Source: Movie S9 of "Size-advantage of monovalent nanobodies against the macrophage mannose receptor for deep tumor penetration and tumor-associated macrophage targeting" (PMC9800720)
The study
The authors use intravital microscopy in living, anaesthetised mice to follow fluorescent nanobodies (small antibody fragments) against the macrophage mannose receptor (MMR), in one-site (monovalent) or two-site (bivalent) form, in liver, healthy leg muscle and tumor.

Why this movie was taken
It is the tumor condition with pre-treatment. MN/MCA1 fibrosarcoma cells had been injected into the hind-leg muscle of a C57BL/6 mouse 3 weeks earlier. Unlabelled bivalent nanobody (32 nmol, i.p.) was given 1 h before; Cy5-labelled monovalent nanobody (2 nmol) was injected i.v. about 20 s after filming began. FITC-dextran marks the blood vessels (green); Cy5 nanobody appears to be the red channel (colours are not stated in the caption; overlap would look yellow-orange). Two-photon Z-stacks, about 17.8 s apart, shown as projections; single panel; printed clock 00:00 to 11:34 (min:s). Scale bar 100 µm. Identified from file order; frames carry no condition label.

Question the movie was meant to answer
After pre-treatment with unlabelled bivalent nanobody, where is the labelled monovalent nanobody signal in tumor tissue, and how does it change over time?

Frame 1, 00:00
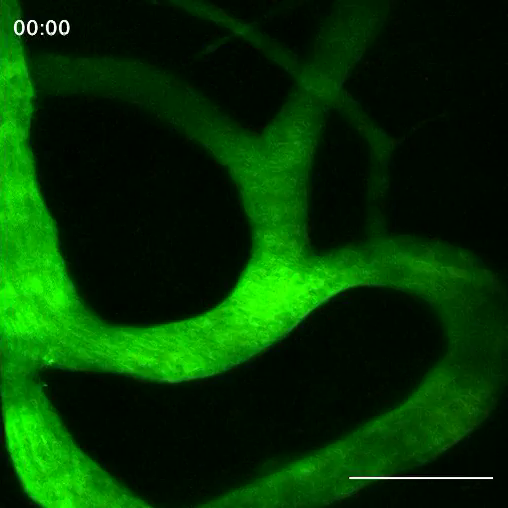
The tumor here is being fed by wide, looping vessels that carry blood and still hold the FITC-dextran inside them. The larger trunks are roughly 40 µm across, curve back on themselves and join at uneven branch points, with only a few thin capillaries between them, a layout typical of tumor vasculature. Fine streaks along the lumens probably come from moving blood cells, which exclude the dextran. The dimmer segments probably lie deeper.

The dark spaces between vessels are not empty: they should hold fibrosarcoma cells, matrix and unlabelled macrophages. In other tumors, some of these macrophages carry MMR, an endocytic receptor that binds and internalises mannose-bearing glycoproteins. A monovalent nanobody of about 15 kDa should cross the vessel wall far more readily than dextran, bind any free MMR, and otherwise be lost within minutes through the kidneys. The unlabelled bivalent nanobody, already given, cannot be seen. It is expected to occupy MMR in liver and other healthy organs; how many tumor receptors it has left free is what the tracer will probe.

No distinct nanobody signal appears in blood or tissue, as expected about 20 s before injection, so this frame is the baseline.

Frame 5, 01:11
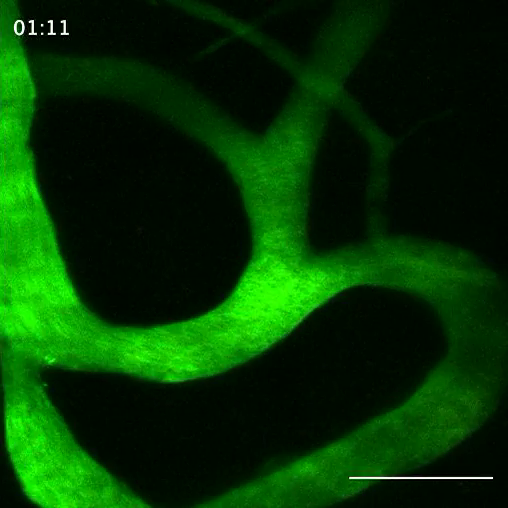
The vessels keep perfusing and still hold their dextran. The mottling and streaks inside the wide trunks rearrange from one stack to the next, as expected if blood cells keep passing through, while the vessel outlines stay put and the tissue between them remains dark. Over a minute, then, there is no visible leak of this large tracer.

No clear nanobody signal has appeared in blood or tissue, although by the stated timing injection was about 50 s ago. Mouse blood recirculates within seconds, so the tracer should have reached these vessels before any receptor binding mattered. Its absence therefore says nothing yet about whether MMR is free or blocked. A late or slow injection is possible, or plasma nanobody too faint to show over the strong dextran signal.

Tiny bright points at one vessel fork stay fixed while blood moves past, so they are probably dextran held in wall or perivascular cells, not flowing particles.

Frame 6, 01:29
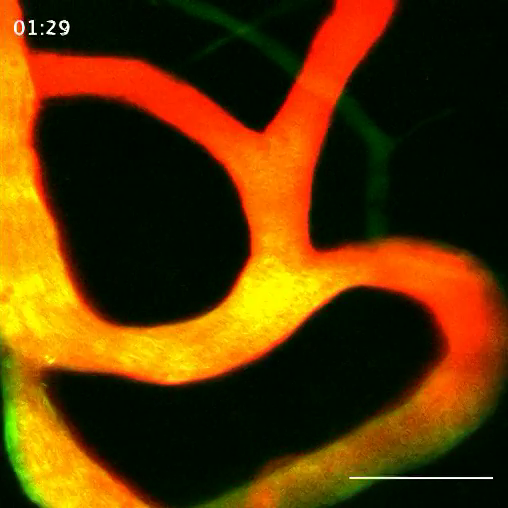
The nanobody bolus has now reached the tumor's circulation: within one stack interval, Cy5 fills most of the wide trunks and overlaps the dextran inside them. This is delivery by flow, not MMR binding, because the signal occupies whole lumens and the tissue between vessels is still dark. It also favours late injection or delivery over the earlier idea that plasma nanobody was simply too faint to see.

Filling is uneven. The thin capillaries still show only dextran, and one side of the lower-left vessel and part of the lower loop carry little Cy5. Labelled and unlabelled blood may be running side by side, since streams joining in laminar flow mix slowly, and the capillaries may lie on slower or longer paths. However, each stack takes many seconds, so depths scanned before the bolus arrived would also lack Cy5.

No escape across the vessel walls is evident yet, so the state of the tumor's MMR remains untested.

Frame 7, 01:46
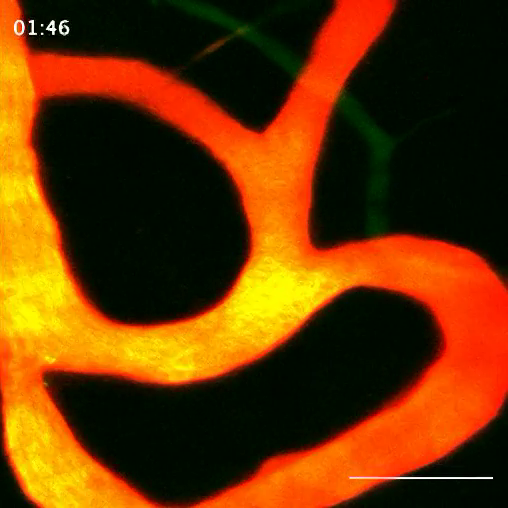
The nanobody has now mixed through nearly all the blood in the wide vessels. The lower loop and the lower-left vessel, partly unlabelled one stack ago, carry Cy5 across their full width. The earlier gaps were therefore a passing stage of bolus arrival, whether from unmixed streams or from depths scanned too early, and not lasting differences in supply.

The small vessels are lagging. One fine capillary near the upper branch now carries Cy5 up to where it crosses a wider thin vessel, while that vessel and its fork still show only dextran. Since the newly labelled capillary is just as dim, weak signal alone is an unlikely explanation; slow flow or a longer feeding path is more probable.

A narrow Cy5 fringe borders the lumens, but glow from the very bright plasma could produce it, so it is not evidence of escape. The deeper interstitium remains dark, with no labelled cells, so MMR availability is still untested.

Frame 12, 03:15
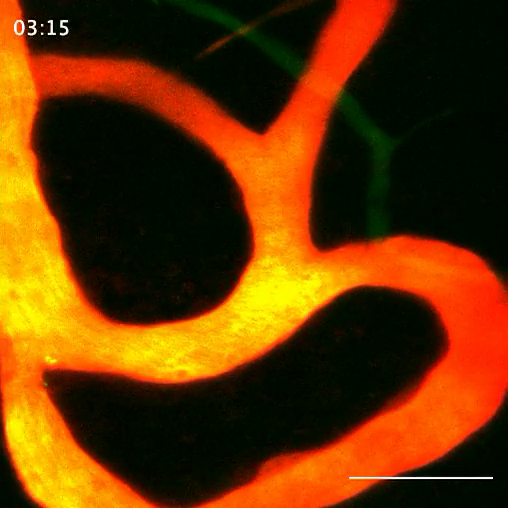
The nanobody is probably starting to leave the blood. Faint Cy5 specks and patches have emerged since about 02:40 in the previously dark tissue, mostly near the trunks at the base of the upper loop, with a few in the lower loop. No matching dextran appears there, so the walls seem to pass the small nanobody while holding back the larger tracer. The patches are barely above background and not cell-shaped, so they could be free nanobody in matrix or the first binding to macrophages; they do not yet show free MMR.

Cy5 has weakened in the upper arching vessel, while most trunks remain at maximum signal. Dextran in the same vessel holds steady, so a tissue shift does not explain the loss; this is probably early plasma clearance, seen first where Cy5 is not clipped.

The fine capillary carries Cy5 beyond the crossing and is already past its brightest point, whereas the neighbouring forked vessel still shows only dextran almost two minutes after the bolus. Its flow is probably nearly stalled, rather than merely delayed.

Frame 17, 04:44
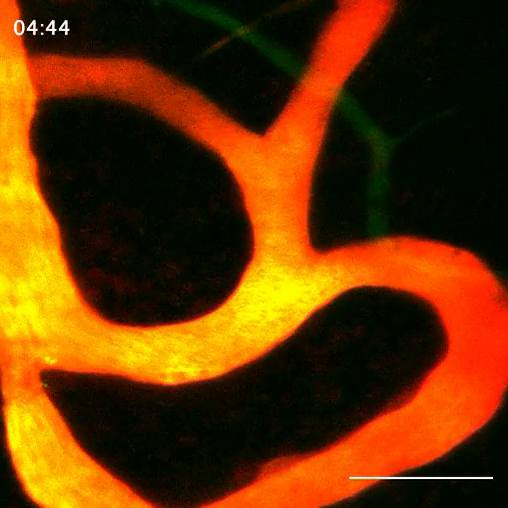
The nanobody is continuing to leak into the tumor interstitium, which strengthens the earlier, tentative reading of escape. The Cy5 patches at the base of the upper loop recur in roughly the same places, and the tissue signal has at least doubled. Others now dot the lower loop, and a faint branched patch has emerged on the fork of the vessel that still lacks labelled plasma. Dextran does not rise in the tissue, so the walls remain size-selective.

Plasma nanobody is falling at the same time: Cy5 has faded by about a tenth in the upper arch, where dextran is steady, as expected with renal filtration and loss into tissue. The fine capillary has lost about half its Cy5, but flow or depth can alter a vessel this thin. Tissue signal rising while plasma dims argues against simple glow. The brightest trunks look unchanged because much of their signal is at maximum.

The patchiness could reflect binding to MMR-positive macrophages or uneven matrix and leak sites. Retention after plasma clears would favour binding, though a non-binding control would be needed to establish MMR specificity.

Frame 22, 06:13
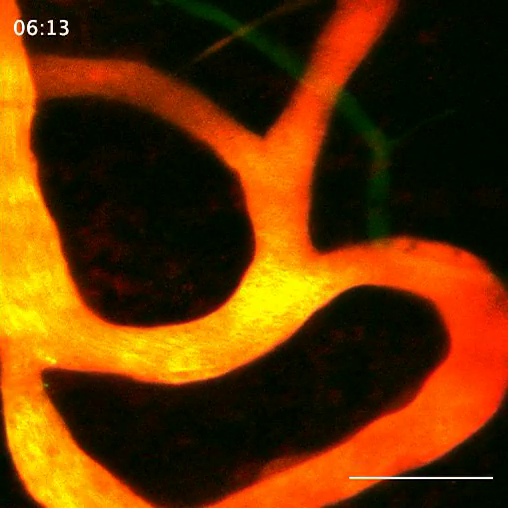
The tumor tissue is still accumulating nanobody. Inside the upper loop, the Cy5 patches have brightened and spread up beside the left-hand trunk. They hold their positions and carry no matching dextran, as expected for a small tracer entering the tissue and lingering at particular sites.

The most cell-like site is the fork of the poorly labelled vessel. Here a branched Cy5 patch, about 30 µm long, overlies the fork and extends short arms beyond the vessel. This could be one or more perivascular macrophages holding nanobody, although matrix around the fork could give a similar shape.

Meanwhile, the upper arch has dimmed further and the upper right trunk has begun to follow, while dextran in both holds steady. Two vessels fading together support plasma clearance; the widest trunks are still at maximum signal and cannot report it. A small Cy5 spot on the arch stands out and stays put as blood flows by. It is a candidate for nanobody held by a wall or perivascular cell, although it could also be a structure overlapping in the projection.

The fine capillary has brightened again and can be followed farther, against the plasma trend, so its fluctuations probably reflect variable flow or small changes in depth.

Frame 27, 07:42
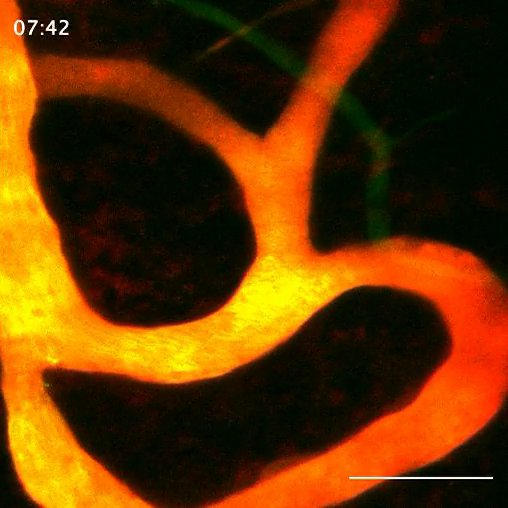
The tumor keeps gaining nanobody. In the upper loop, the Cy5 patches beside the left-hand trunk are about a quarter brighter and more extended, and others have become clearer outside the upper right trunk. They recur at the same sites without matching dextran. Freely diffusing nanobody should spread and even out over minutes, so fixed patches suggest local retention, perhaps on MMR-positive macrophages, although matrix pockets fed by steady leakage could look similar.

The branched patch at the fork has also brightened and keeps its shape and arms. It is the best candidate for a labelled perivascular cell, though no macrophage marker tests this. The stem below it still carries dextran with little Cy5, so that vessel receives little labelled plasma and its flow is probably very poor.

Plasma has dimmed again in the arch and in the upper right trunk, and the outer part of the lower loop's bend is darkening too. The arch's small Cy5 spot has held its place and stands out, which strengthens the case for nanobody held by a wall-associated or overlying cell rather than carried in blood.

Most blood remains far brighter than tissue, so retention after clearance is still untested.

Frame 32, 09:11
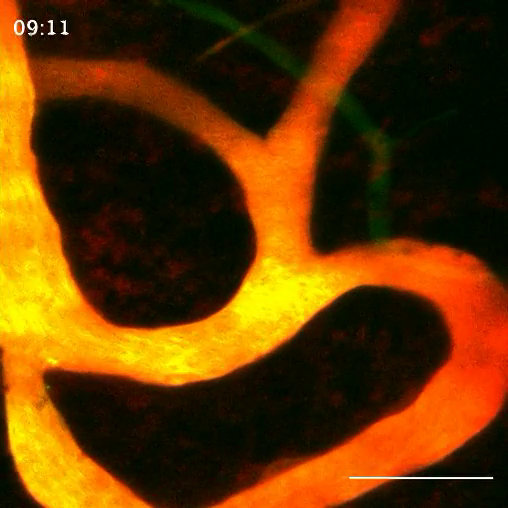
The tumor is still gaining nanobody in tissue while the blood keeps losing it. In the upper loop, the Cy5 patches beside the left-hand trunk are modestly brighter at the same sites, still without dextran; those in the lower loop and outside the right-hand trunk have gained as well. Cy5 has faded further in the upper arch and the upper right trunk, and the darker, mottled area on the outer bend of the lower loop has spread. Dextran holds steady in all three, so local blood-cell crowding is an unlikely cause; plasma nanobody is falling, as expected with renal clearance. Tissue rising against falling plasma favours retention, possibly on free MMR, but does not identify the cells.

The arch's Cy5 spot remains fixed as its surroundings dim, and the branched patch at the fork keeps its form and brightens, further supporting local retention.

Just below the lower-left junction, small dye-free bodies, up to roughly 7 µm across, have appeared near the wall since about 08:00 and recur from stack to stack. These could be slowed or adherent blood cells, perhaps leukocytes, which exclude both tracers.

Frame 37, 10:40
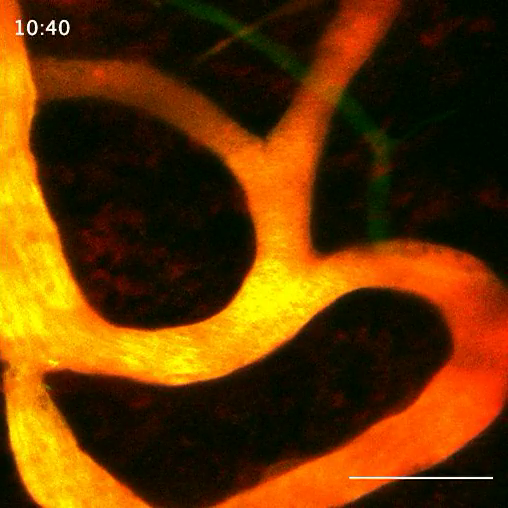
The tumor's brightest nanobody sites are gaining only slowly, but weaker signal continues to build in the tissue between and beyond them. The Cy5 patches in the upper loop keep their sites and brighten only a little, still with no dextran, while the lower loop, the tissue under the arch and the area outside the right-hand trunk go on rising. Plasma continues a slow loss in the arch, leaving its fixed spot distinct. This favours local retention, possibly by MMR-positive macrophages, with further entry into the interstitium, but blood remains far brighter than tissue, so slow leakage could still be sustaining the patches.

The darkening on the lower loop's bend now also forms a band across the lumen. Because blood flows through it and dextran there has been dim from the start, this is unlikely to be a separate plasma pool; falling Cy5 is probably exposing a deeper or shaded segment that clipped signal had masked.

The dye-free bodies below the lower-left junction persist in varying arrangements, and others now lie along the opposite wall. Slowed, crawling or adherent leukocytes could produce this, though their identity is untested. Dark notches along the bend's outer wall are less informative, because dextran is also weak there.

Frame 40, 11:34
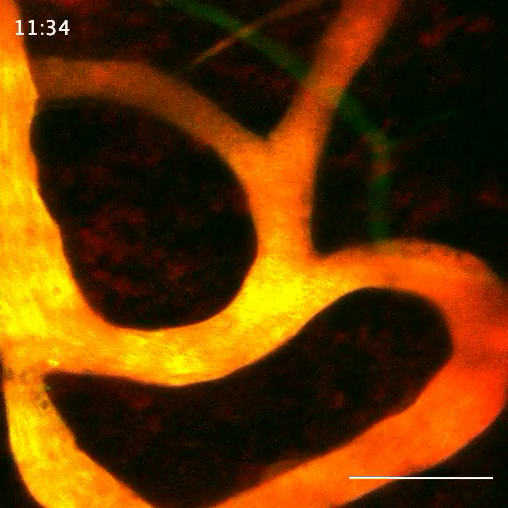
The tumor has reached a slow phase: its brightest nanobody patches hold their level while fainter tissue signal still creeps up and blood still carries most of the tracer. The upper-loop patches keep their sites and nearly their brightness, without matching dextran, but the weaker tissue around them and outside the right-hand trunk is slightly brighter. The arch dims only a little, and its Cy5 spot remains distinct. The fine capillary brightens again, as expected from variable flow or depth. The forked vessel still carries mainly dextran about 10 minutes after the bolus, supporting near-stalled flow, and the branched patch at its fork persists.

The dye-free bodies below the lower-left junction remain near the wall. They could be slowed or arrested leukocytes, though their identity is unproven.

By the end, then, pre-treatment has not prevented patchy, persistent tracer signal in tumor tissue. Free MMR on macrophages is a plausible cause, but without cell labels, plasma washout or a non-binding control, leakage and matrix trapping remain possible.

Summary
Wide, looping tumor vessels held FITC-dextran throughout, while the surrounding tissue was dark at 00:00. The Cy5 nanobody arrived between 01:11 and 01:29 and had filled nearly all the wide vessels by 01:46. From about 02:40, weak Cy5 patches emerged between vessels without matching dextran, so the small nanobody probably crossed walls that held back the larger tracer. Tissue Cy5 rose throughout: the brightest patches approached a plateau after about 09:11, but fainter signal around them was still rising at 11:34. Meanwhile Cy5 fell by almost half in the upper arch and later by about a third in the upper right trunk, with steady dextran, probably through renal clearance and loss into tissue. The brightest trunks stayed at maximum signal and could not show a fall.

Rising tissue signal alongside fading plasma favours local retention. A branched patch about 30 µm long at the fork of the poorly labelled vessel looks cell-like from 06:13, and a small spot on the arch stayed distinct to the end. MMR-positive macrophages are likely but unproven sites. In a mouse lung-carcinoma model, co-injected unlabelled bivalent anti-MMR nanobody lowered uptake of a monovalent anti-MMR nanobody conjugate in other organs and raised it in tumor [PMC8132149].

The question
Partly answered. The labelled monovalent nanobody is mainly in the blood: absent at 00:00, filling the wide vessels at 01:46 and still strongest there at 11:34. A weaker, patchy signal builds up in the interstitium, from about 02:40 to the end, strongest inside the upper loop and at sites outside the right-hand trunk. Pre-treatment with unlabelled bivalent nanobody therefore did not abolish tracer entry or accumulation in tumor tissue.

The paper's companion movies help. In the tumor without pre-treatment, perivascular patches emerge on a similar schedule. In healthy muscle, discrete fixed sites light up without pre-treatment, whereas with it the signal is mostly vascular and diffuse, and fades, with no comparable fixed sites evident. This pattern fits muscle receptors being blocked while some tumor sites stay available, but each condition is one movie with unknown display scaling, so amounts cannot be compared. Binding to free MMR is still not shown, because plasma never cleared, no cells are labelled, and there is no non-binding nanobody.

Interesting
1. The forked vessel carried dextran from the start but little Cy5 ten minutes after the bolus (01:46 to 11:34), while a fine capillary crossing it filled. Its dextran pattern is nearly fixed between stacks. It may be nearly stalled, although a lymphatic or an autofluorescent fibre is possible. I am confident of the difference, less so of the cause. Line-scan flow imaging and endothelial or lymphatic labels would test it.

2. Dye-free bodies, up to roughly 7 µm across, appear near the wall below the lower-left junction from about 08:00 and recur to 11:34, with others later on the opposite wall. They could be slowed, crawling or arrested leukocytes, or small platelet clots. Confidence is moderate that they are slowed or attached and low for identity. Fast imaging with Ly6G, CD45 and platelet labels would help.

3. Cy5 patches are uneven, stronger in the upper loop than the lower, and one at the fork is branched like a cell. This could reflect macrophage clusters, leaky wall segments or depth. Confidence is good for the pattern and low for the cause. Macrophage reporter mice, a non-binding nanobody and post-imaging MMR staining could separate these.

